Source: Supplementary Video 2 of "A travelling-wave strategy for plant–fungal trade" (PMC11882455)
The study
The authors grow mycorrhizal fungi with carrot root organ cultures in two-compartment Petri plates. The fungus, but not the root, can cross into a second compartment lined with cellophane. A robot images this fungus-only compartment repeatedly at x2 magnification, and software extracts the hyphal network as a graph.

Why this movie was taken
It illustrates the tracking step in one small region of a plate. The grey background is the unlabelled microscope image, stitched from overlapping tiles, so straight seams and shading steps are imaging artefacts. Overlaid numbered discs are nodes (hyphal tips, branches or junctions); disc colour corresponds to the node's label, maintained over time. Coloured lines are edges (hyphal segments between nodes); their colour is kept while both end nodes stay the same. Colours do not report any biological signal. Printed clock: 16 h to 99 h over 35 frames; typical imaging interval 2 h. Scale bar 1 mm. The strain is not stated for this movie; probably Rhizophagus irregularis A5. The clock's zero is probably the start of imaging.

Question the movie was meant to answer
How do individual nodes and hyphal segments in one region change over time, and can each be followed from frame to frame?

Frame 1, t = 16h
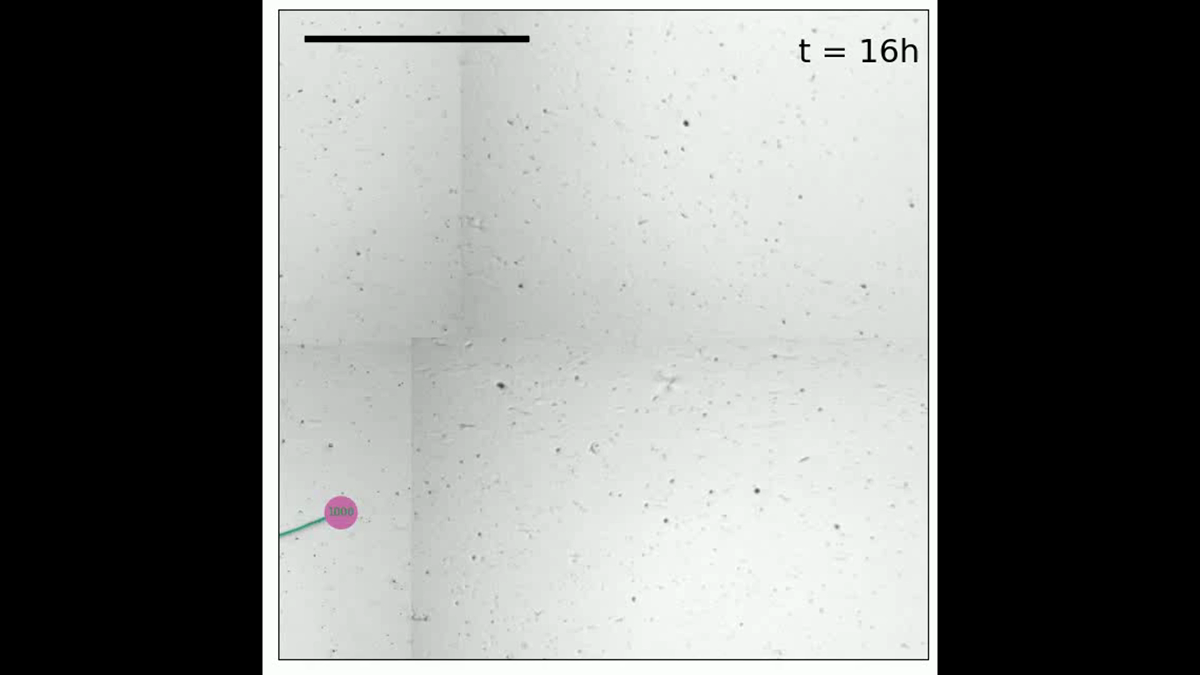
An arbuscular mycorrhizal fungus is beginning to explore ground that its host root cannot reach. From other work, these fungi depend on the plant for carbon, received as lipids and sugars, and return phosphorus and other nutrients gathered by hyphae outside the root. The hyphae are largely undivided tubes with many nuclei in a shared cytoplasm, so streaming can carry lipid, nuclei and nutrients over long distances. Each hypha extends in its tip region, probably at or just behind the apex (a review describes the extension as subapical, PMC12712441), where new membrane and wall material must be delivered. New tips arise by branching, and hyphae can fuse, turning a tree into a looped network. Because segments behind the tip region stay largely in place, junctions can serve as lasting landmarks, while tips are the points that move. The experiment asks whether each can be followed as the network builds.

At 16 h this region, nearly 3 mm wide, is almost uncolonised. One hypha has entered from the left edge and reaches about 0.3 mm inward, ending at node 1000, which is its apparent growing tip. It shows no branch within the region. Its carbon must come from behind, through mycelium outside the view, so it is probably a leading hypha of the advancing colony; its speed cannot be judged from one frame.

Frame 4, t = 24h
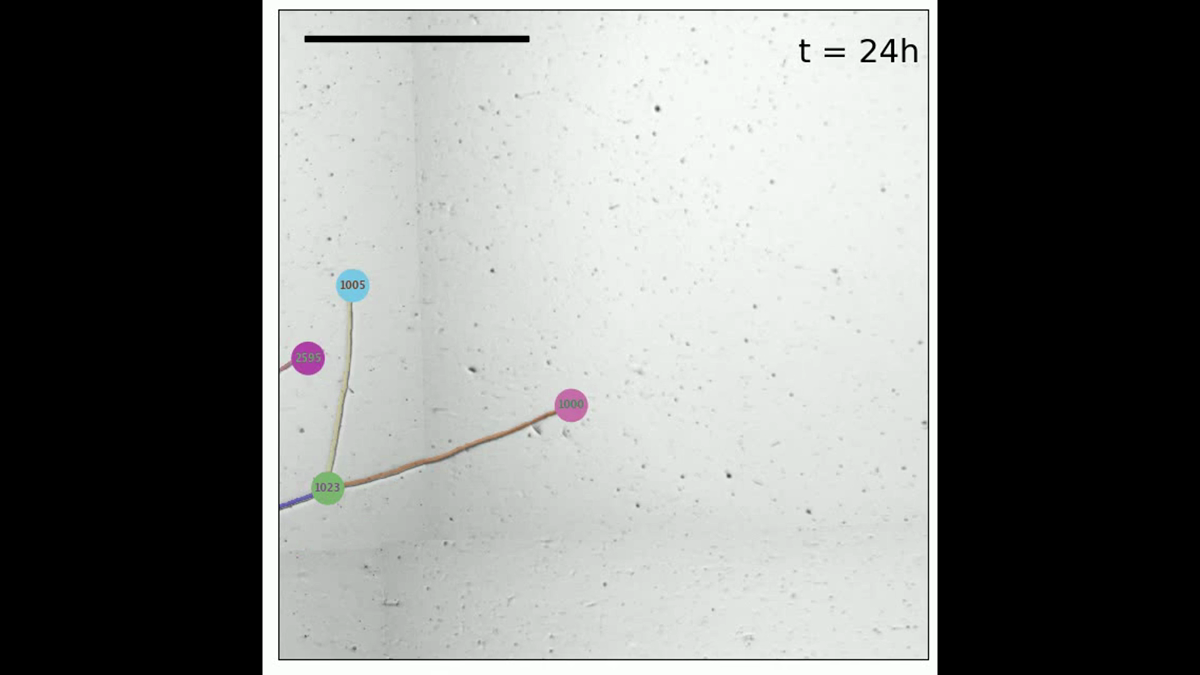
The leading hypha is advancing steadily and has branched just behind its tip, adding a second fast growth point. Tip 1000 travelled about 1.2 mm in 8 h, roughly 0.15 mm/h without an obvious pause, which confirms it as a growing end. By 18 h a short, still untracked side branch stood about 0.17 mm behind it, on wall laid down after 16 h, so a second site of polarised growth formed within 2 h.

That branch, tip 1005, diverges steeply and now measures about 0.9 mm. It elongates about as fast as its parent, with no visible slowing of either tip, suggesting that supply from behind, probably carried by streaming, is not yet limiting. Two smaller outgrowths have also begun by 24 h: a stub of about 0.06 mm some 0.2 mm behind tip 1000, and one of about 0.03 mm on the flank of the 1005 branch. Both have no nodes yet. The junction stays fixed against the substrate; its change from 1011 to 1023 is a tracking relabel.

A third tip, 2595, has entered from outside the region and moves less than half as fast. It is heading toward the new branch but has not touched it.

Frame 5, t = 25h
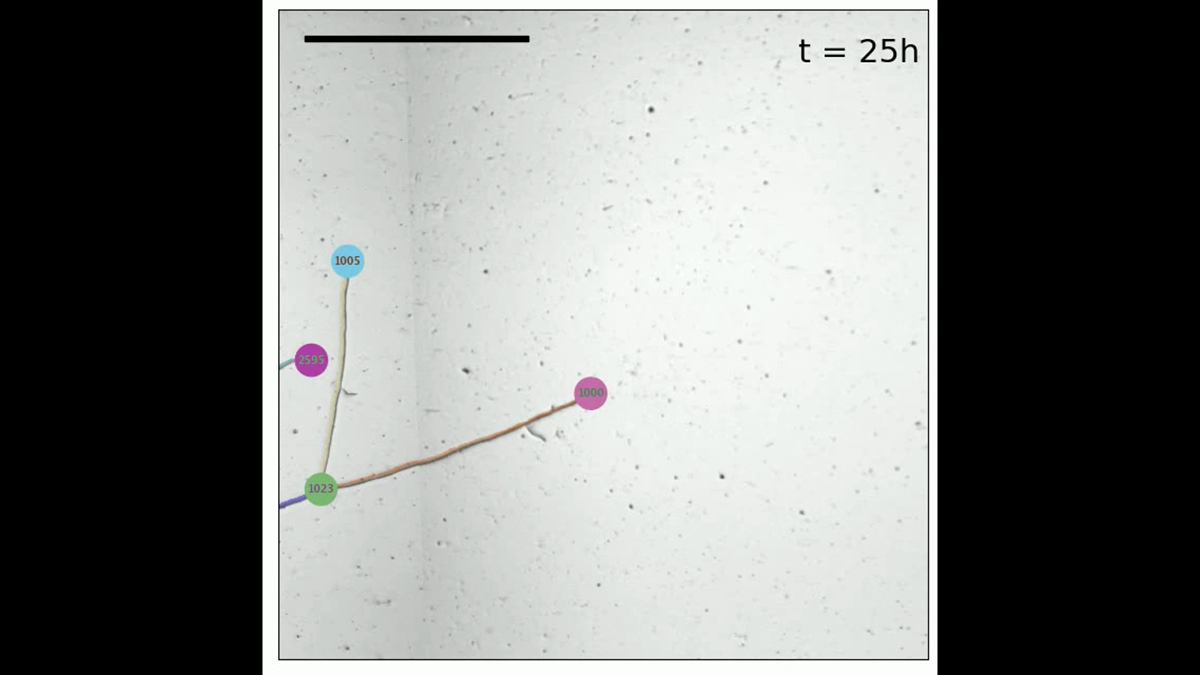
The young hyphae are starting to ramify along their flanks while their main tips keep advancing. A fine lateral, attached about 0.3 mm behind tip 1000, roughly doubled to about 0.1 mm. The stub on the 1005 branch also lengthened, to about 0.07 mm. They have no nodes yet, but elongation while attached argues for growth rather than debris. A third, tiny bump has appeared nearer tip 1000, although the disc may have hidden it before.

The laterals are slower and look thinner than the leaders, so they are probably fine exploratory or absorbing branches. Each needs its own site of vesicle delivery in previously extended wall.

Relative to the substrate, tips 1000 and 1005 gained about 0.12 mm, with no clear sign that branching slows them. Tip 2595 crept about 0.04 mm and remains short of the 1005 branch, so no fusion is visible.

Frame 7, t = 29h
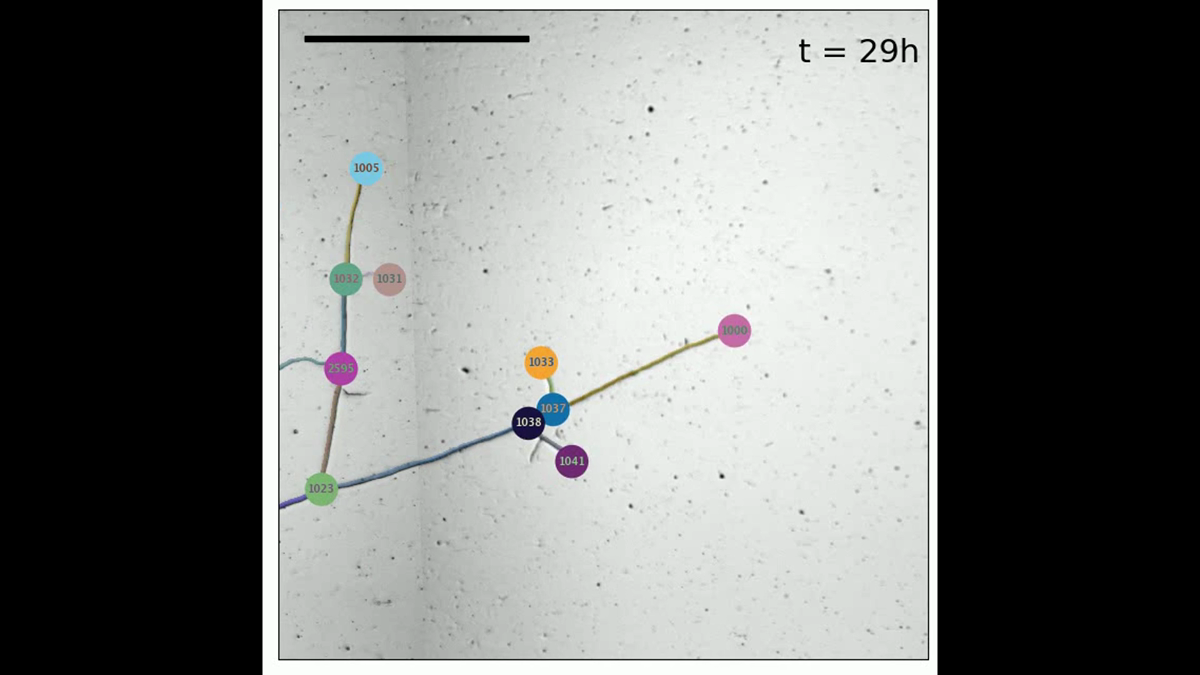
The mycelium is filling in behind its front, and the first apparent loop may be closing. Tip 2595 has now met the flank of the 1005 branch, and no hypha emerges on the far side. That fits tip-to-side fusion, common within strains of these fungi in other work, but contact or crossing without shared cytoplasm remains possible.

The tiny bump near tip 1000 was a real branch: it is now lateral 1033, about 0.2 mm long. A new lateral, 1031, left the 1005 branch just behind that tip's 25 h position. Lateral 1041 reached about 0.26 mm by 27 h, then stalled while its own side branch lengthened, so growth probably shifted between neighbouring tips. The old stub below 2595 also lengthened slightly; only its tracking nodes vanished.

Tip 1000 gained 0.7 mm (about 0.17 mm/h). Tip 1005 gained 0.42 mm, mostly before 27 h, so the leaders no longer match; supply or local branching could explain this.

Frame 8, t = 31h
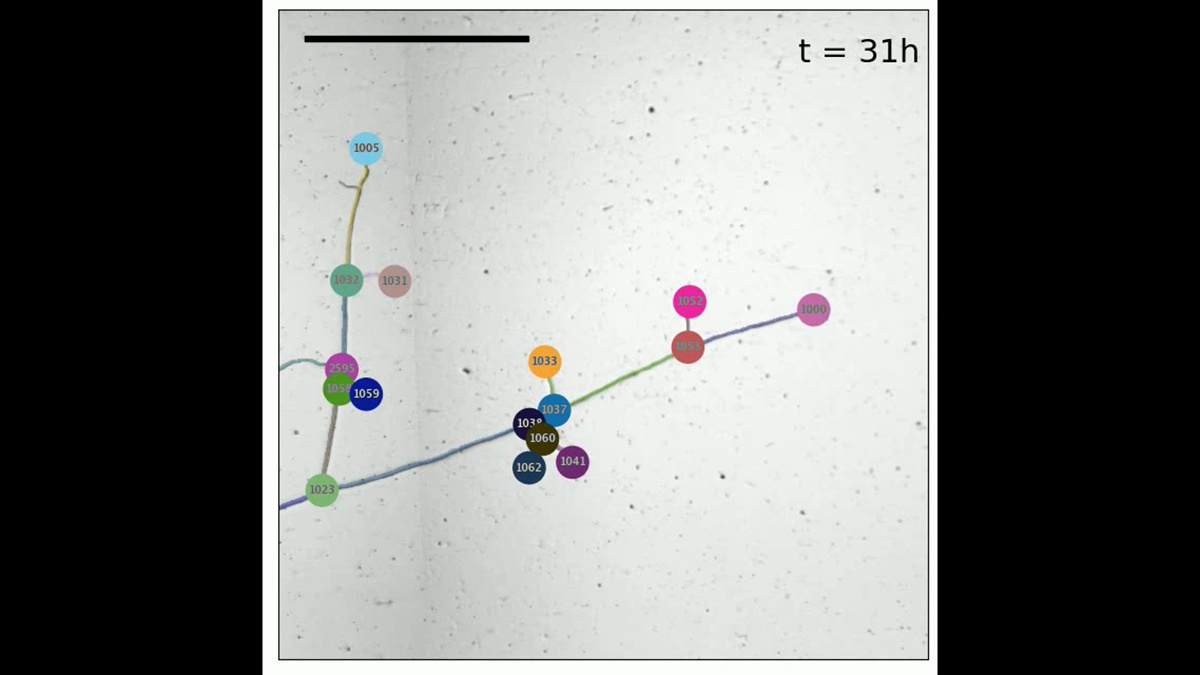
Growth is now concentrated in the tip of the leading hypha, while older side branches and the second leader slow down. Tip 1000 advanced another 0.37 mm (about 0.18 mm/h), whereas tip 1005 gained only about 0.09 mm along a slightly wavy course, so its slowing has persisted.

Both leaders made new laterals shortly behind their 29 h tips. On the 1000 hypha, branch 1052 reached about 0.2 mm from wall that was already present. A finer, untracked branch of about 0.1 mm left the 1005 hypha. New sites of tip growth thus keep forming near the apex, probably where recently laid wall is still easy to remodel.

Laterals 1031, 1033 and 1041 barely changed, and 1062 lengthened slightly at most, which weakens the earlier idea that growth shifted from 1041 to its neighbour. These may be short-lived branches with limited growth. Nodes 1058–1062 mark existing structures, not new growth. Contact at 2595 persists with no outgrowth beyond it, consistent with fusion but not proof.

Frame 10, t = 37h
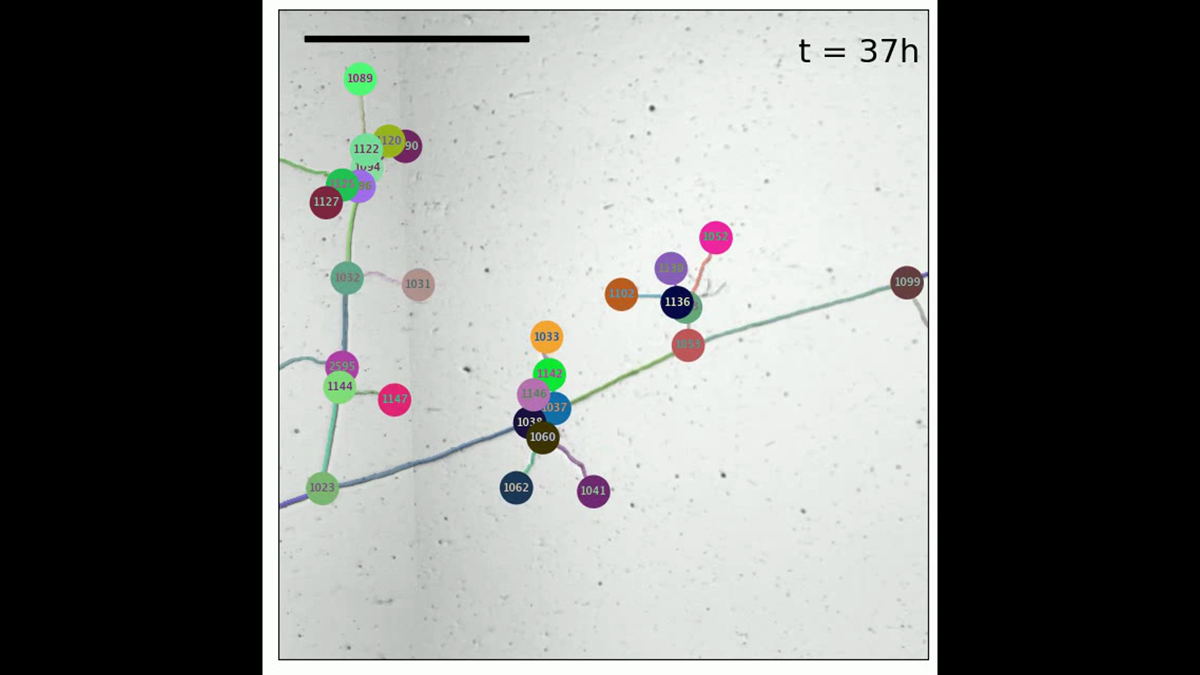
The fungus is thickening its network behind the front by reviving side branches that had seemed finished, while the leading hypha runs on out of view. Tip 1000 still made about 0.19 mm/h to 33 h and had left the region by 37 h, leaving a new branch at junction 1099.

Laterals 1041, 1062, 1031 and 1033 each gained about 0.1–0.17 mm, so my earlier idea that their growth was ending looks wrong: they paused, then resumed. They did not restart together. Laterals 1033 and 1062 had already made about half or more of their gain by 33 h, whereas 1041 and 1031 made nearly all or most of theirs after 33 h, which suggests control at each tip rather than one common signal. Lateral 1052 reached nearly 0.5 mm and produced several fine side branches within 4 h, resembling the branched, probably absorptive tufts these fungi make elsewhere. Cytoplasm and carbon may now be reaching flanking tips, though this cannot be seen.

The second leader continues slowly, about 0.05 mm/h, and forks. Its end is now 1089; at 33 h label 1005 jumped to its lateral, which now appears continuous with a hypha reaching the left edge. It probably grew there, but an incoming hypha could have met it.

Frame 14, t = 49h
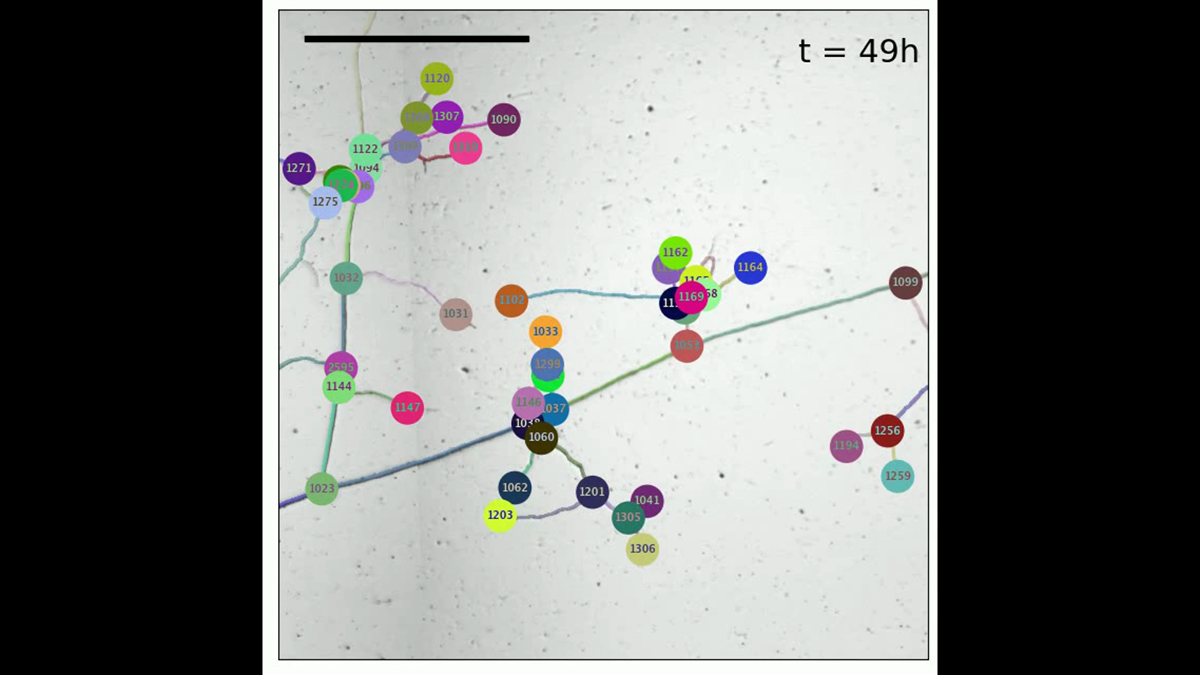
The fungus is now filling in this region from its flanks, with growth spread over many tips and fine branches. On the tuft, tip 1102 has run about 0.5 mm in 12 h (about 0.04 mm/h) into open ground, while the tuft's other tracked tips have almost stopped. Lost label 1052 reflects tracking, not clear retraction.

Several laterals fork as they extend. Node 1041 kept its place to 39 h, but the hypha already reached about 0.1 mm past it by then, so this tip had not stopped; it forked near its old node by 43 h, then showed no node movement to 45 h and forked again by 49 h. Incoming tip 1194 likewise forked near its 45 h position. Vesicle delivery may be shifting to new apical sites, though it cannot be seen.

Beside junction 1096, a side branch of the 1127 hypha grew back to the neighbouring hypha by 43 h, outlining a small loop that persists. Fusion is likely; overlap remains possible. Hyphae 1090, 1120 and 1310 fan out opposite. The second leader left view by 45 h, still slow, whereas 1033 and 1062 again barely grew.

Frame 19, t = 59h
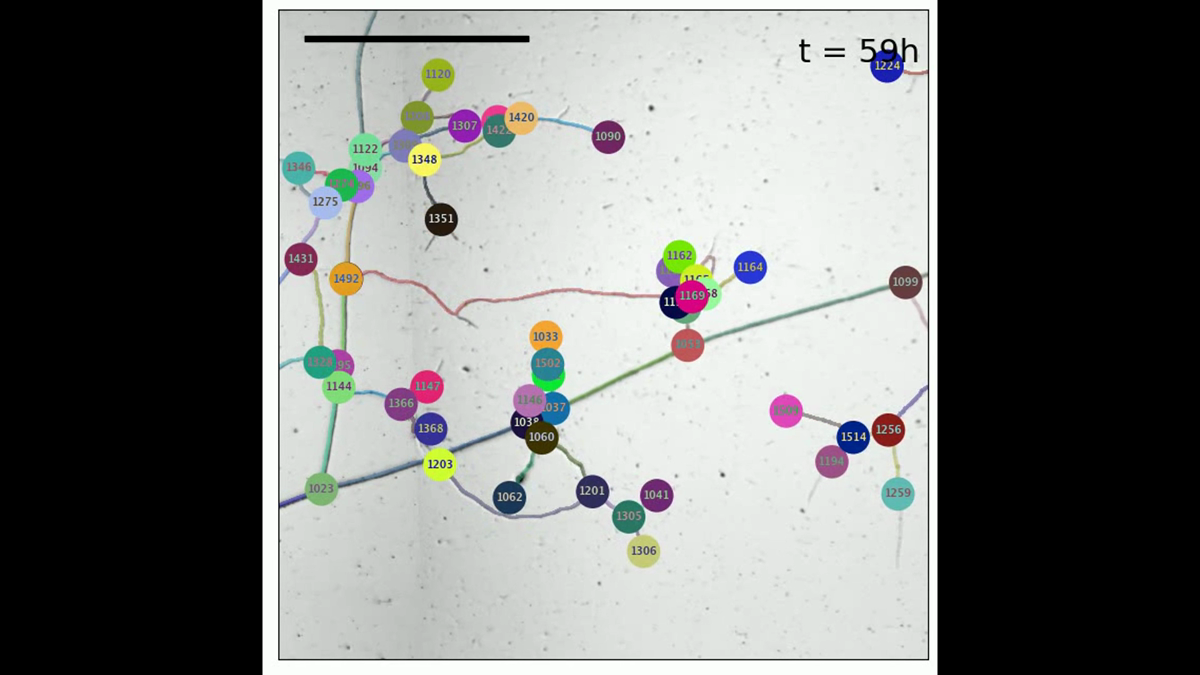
The mycelium is shifting from branching into open ground to linking its own hyphae. Lateral 1031 bears a short side branch, first visible at 53 h, that points at the slowly approaching tip 1102. The gap between them was covered by 55 h, and the two have looked continuous since 57 h, so this was probably a tip-to-tip meeting. This path joins the two leaders' branch systems into a loop over 1 mm wide. The old 1031 end remains as a spur, so the vanished labels mean contact, not death or retraction.

Similar meetings followed. Tip 1328 reached the hypha beside 2595 by 57 h and stopped; tip 1203 advanced about 0.045 mm/h, reached the original leading hypha by 57 h, then also halted. From the opposite side, a new branch grew down from junction 1366 on the second leader's lateral: it was close to the leading hypha at 55 h and runs to it by 59 h, at almost the same spot as 1203. That probably closes another loop between the leaders, although discs cover the contact. Branch 1310 met the 1090 hypha. Arrest on contact fits fusion, which would give cytoplasm and nutrients alternative routes, but shared flow is not visible.

Exploration continues alongside: tip 1090 gained nearly 0.5 mm, new branch 1351 grew and forked, and fresh tips extend from the 1256 hypha. Laterals 1033, 1041 and 1164 stayed nearly still.

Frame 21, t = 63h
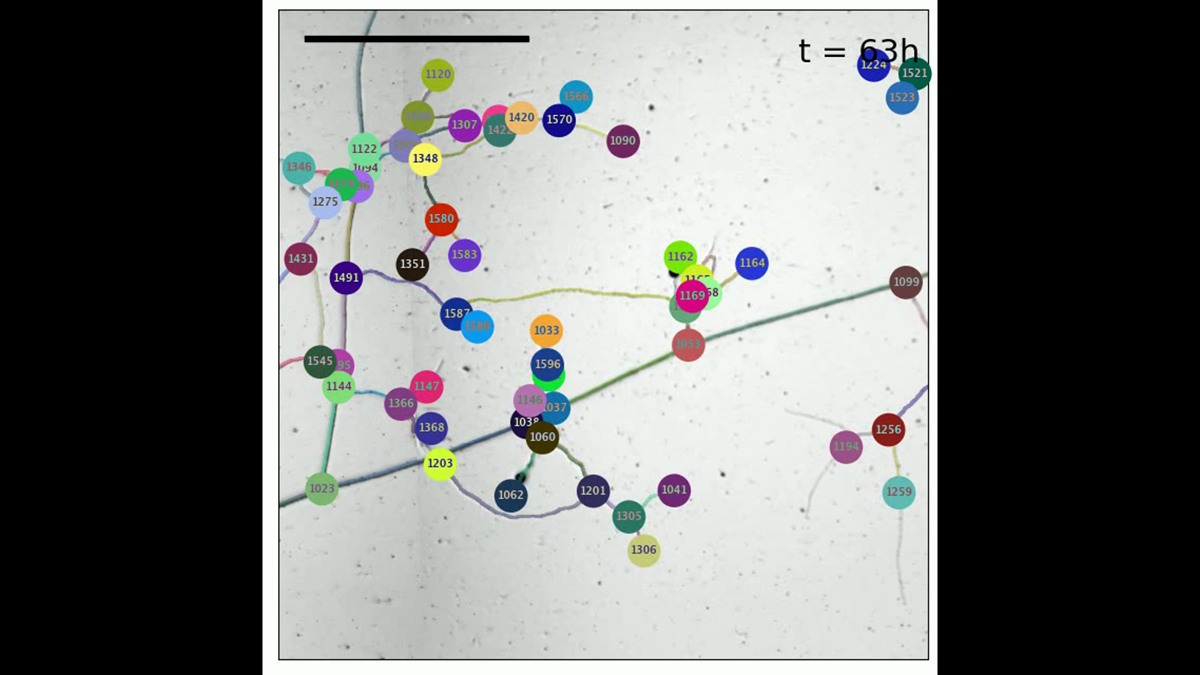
The fungus is now filling space at a slower pace, with modest growth spread over many fine tips, while the links made by 57 h hold. The fork on branch 1351 was already present at 59 h. Its left arm gained about 0.07 mm by 61 h, when a small gap still separated it from the hypha that closed the large loop. By 63 h its node had slowed about 0.07 mm short, but the disc spans the remaining gap, so contact cannot be judged; another fusion is possible. The right arm lengthened and forked.

The fastest clear growth is the fine, mostly untracked hypha beyond 1259, which gained about 0.17 mm in 4 h. Tip 1090 slowed to about 0.02 mm/h while its side branch lengthened. Tip 1041 gained about 0.08 mm, so its stillness was another pause. Vesicle supply may shift between tips, but the hypha beside 1194 persists despite lost labels.

A compact, dark swelling on lateral 1062 is enlarging: its visible width rose from about 36 µm at 59 h to about 50 µm now. Another shows near 1162, where a disc had covered it. Steady swelling on a living hypha favours young spores, which store lipid, over debris; identity is still not proven.

